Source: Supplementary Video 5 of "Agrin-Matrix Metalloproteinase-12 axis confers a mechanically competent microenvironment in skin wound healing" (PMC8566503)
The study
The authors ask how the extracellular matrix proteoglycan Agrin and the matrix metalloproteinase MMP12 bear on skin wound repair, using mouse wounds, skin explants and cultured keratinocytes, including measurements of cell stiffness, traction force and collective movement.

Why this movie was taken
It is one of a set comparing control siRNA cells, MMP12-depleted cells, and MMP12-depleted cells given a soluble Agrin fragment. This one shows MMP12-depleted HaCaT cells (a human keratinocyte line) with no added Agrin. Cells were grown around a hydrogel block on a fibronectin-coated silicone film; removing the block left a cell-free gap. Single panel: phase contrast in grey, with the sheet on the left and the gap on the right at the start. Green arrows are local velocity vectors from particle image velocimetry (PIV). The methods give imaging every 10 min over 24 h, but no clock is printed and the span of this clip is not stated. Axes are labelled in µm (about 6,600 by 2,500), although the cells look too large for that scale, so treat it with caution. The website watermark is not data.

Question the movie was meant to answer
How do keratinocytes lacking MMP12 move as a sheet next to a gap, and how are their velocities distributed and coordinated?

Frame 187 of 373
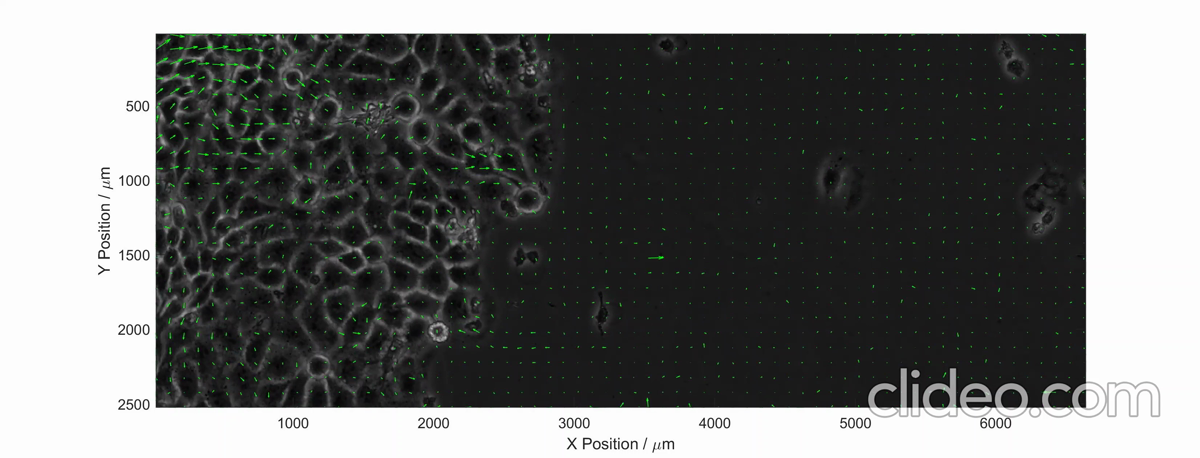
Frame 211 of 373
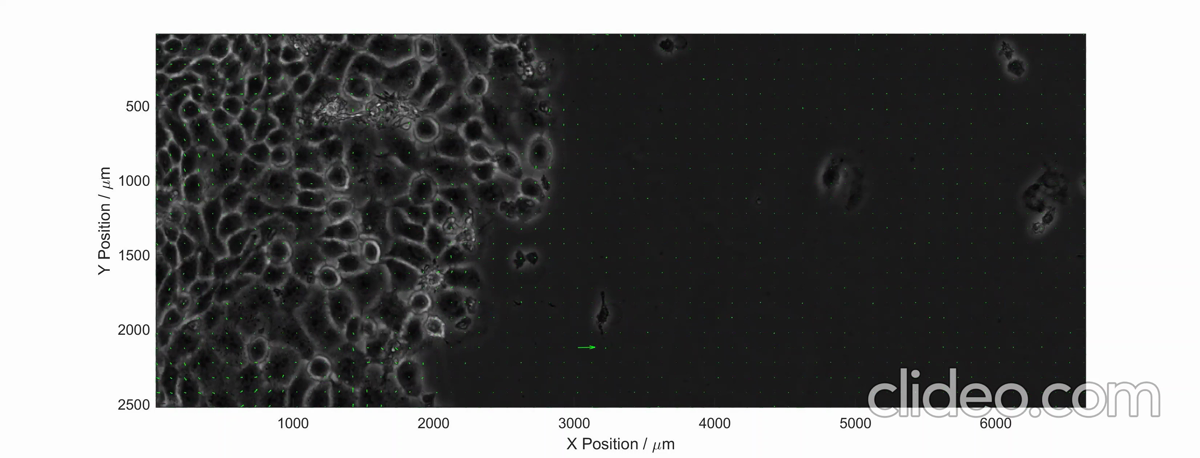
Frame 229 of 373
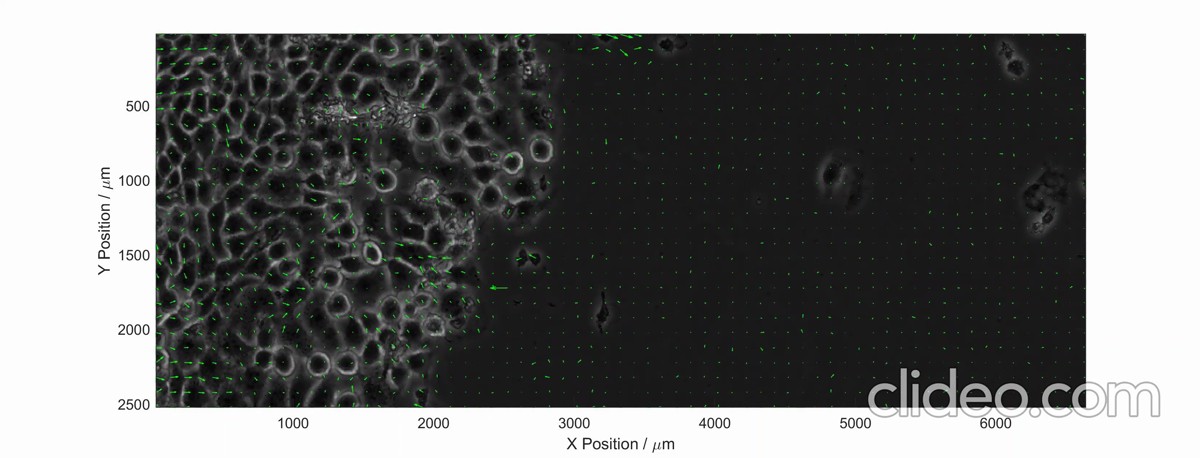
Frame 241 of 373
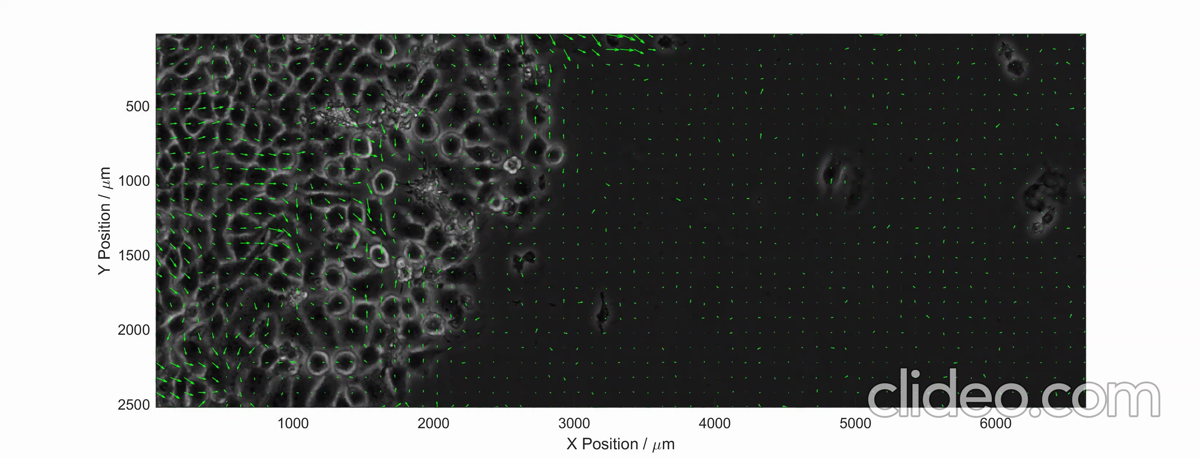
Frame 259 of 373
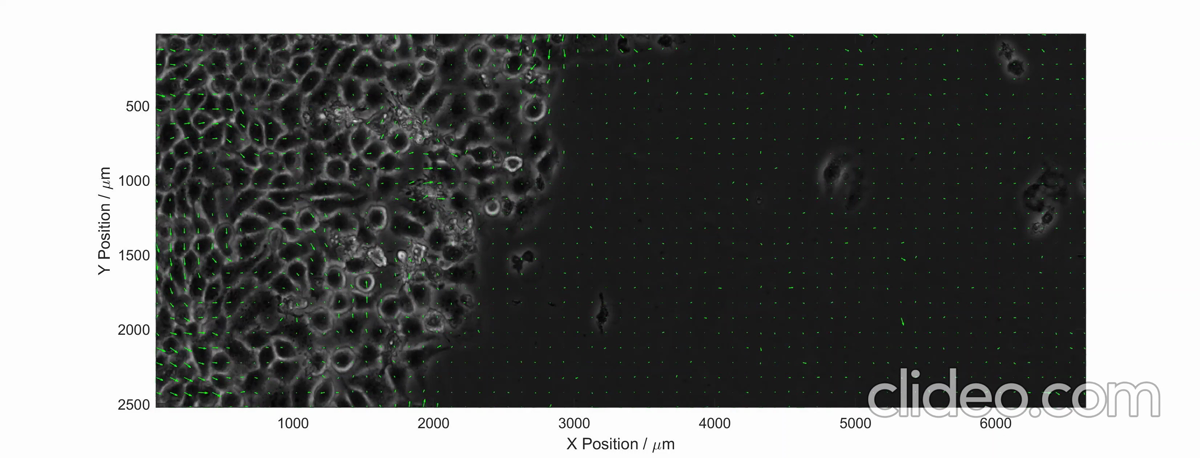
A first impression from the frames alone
Deaths concentrate where cells are larger, not where packing is tightest. Frames show most rounding, blebbing and granular breakdown among the larger front cells, while the small-celled rear has few deaths until late. If crowding were the main killer, the densest region should lose cells first. This weakens the simple compression account in the notes. Inference: front cells may instead be losing matrix grip, or failing under mixed pushing and pulling, or the substrate near the former hydrogel may be worse. High density may even protect the rear. The control sheet was reported to contain granular patches too, so MMP12 specificity is open.

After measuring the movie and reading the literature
Cells die behind the front of stalled sheet
In one keratinocyte sheet lacking MMP12 whose front barely advances, 32 of 36 clear cell breakdowns fell in the front part, mostly a few cells behind the edge, but a cell's size did not predict whether it died, and the death sites may even have been squeezed.

The first reader saw death among larger cells near the front of an MMP12-depleted sheet and little in the packed rear. The place is right. On distinct, arrow-free images I scored 36 clear breakdowns by eye; 32 lay in the front part and 4 in the rear, about 0.25 against 0.05 per detected cell. The outermost row is relatively spared: events peak 50 to 200 pixels back, roughly two to eight cells. A fixed-threshold debris map shows the same middle belt, although late in the clip the rear third holds as much debris as the front third.

Size does not explain it. Dying cells just before collapse were neither larger nor less crowded than others. Front cells are on average larger, but the difference is modest at mid-clip, and the largest cells at frame 157 were behind the belt.

Nor is compression dismissed. A densely packed region need not have been squeezed: the far rear is carried in at unchanged length, while the zone between it and the fixed front shortens by 24%. Around death sites, area fell 13% over the preceding ten images, with 21 of 32 shrinking by more than 5%, against 3% at sites matched for distance from the edge. That is not significant (p=0.12), and retraction of rounding cells would look alike. Squeezing and loss of grip are nearly level; I lean slightly to loss of grip because many cells round up beside clear spaces and translucent blebs. Cause and mode of death are untested: the movie has no reporter.

Among the other movies, the pattern is measured in one of five (MMP12-depleted plus Agrin). In Agrin-depleted cells I see a belt by eye, but the measure finds the rear equally affected. The three advancing sheets show little. So heavy breakdown accompanies stalling in these six fields; whether it causes or follows the stall is unknown, and one field per condition cannot establish an MMP12 effect.

The paper plots the slow migration in Fig. S9m, and shows traction in Figs 3 and 5, but I found no mention of death in text, supplement or review file. The nearest paper opened, PMC4848481, shows silenced epithelial cells killed by compaction. What is left as new is only the belt behind a stalled keratinocyte front, a modest caution for reading low velocity and traction as purely mechanical.

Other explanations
1. Squeezing between a fixed front and the inflowing rear: about 35%, nearly level with the best account. For: -12.8% area before death, 21 of 32 sites; 24% shortening of the zone ending at the rear of the belt, none in the far rear, so dense does not mean squeezed and the first reader's inference does not exclude compression. Against: not significant versus matched sites; dying cells not locally denser; at onset (frames 157-211) the front columns changed only -8, +5, -8%. Retraction of rounding cells would also shrink these patches.
2. Poor substrate or hydrogel-removal damage near the edge: about 15%. For: in Videos 2 and 6 cells enter the gap from the side while the imaged front stays still. Against: front cells at frame 61 look spread; controls used the same method.
3. Light or transfection stress with density protective: about 10%. For: 24 h of phase plus mercury-lamp imaging, halos rise sheet-wide. Against: outermost row spared; control exposure presumably the same.
4. SDS for the stress-free reference: <2%. Video 6 loses its cells abruptly at frames 74-75; here deaths build up over more than 30 images.
5. Large cells intrinsically vulnerable: <5%; all size tests failed.

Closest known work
PMC4848481 (opened, passages read): scribble-silenced MDCK cells are hypersensitive to compaction and die or extrude via ROCK-p38-p53, also in pure cultures at high density or after substrate release. Same: a gene-silenced epithelial sheet where squeezing by neighbours may kill. Differs: there death follows measured crowding; here deaths lie in a belt behind a stalled wound edge, dying cells are not denser, and squeezing is unproven. What is left as new is the location behind a stalled keratinocyte front. PMC12571905 (abstract only, not opened): crowded cells with least energy are extruded; density alone does not select. PMC2222748 (opening only, not opened): cell contact inhibits apoptosis in colonic cells. PMC8566503 (source, opened): same movies, no death analysis. Searches cover only titles and abstracts of open papers.

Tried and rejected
A debris index with a threshold relative to contrast missed debris plainly visible in main frames 289-373, so it was dropped and replaced by a fixed-threshold one that does detect it. The replacement did not confirm the front excess in Video 2, and this is kept as evidence against. The blob detector was used only for approximate counts. A first script ran out of memory. Held frames, not splices, explain the frame differences.

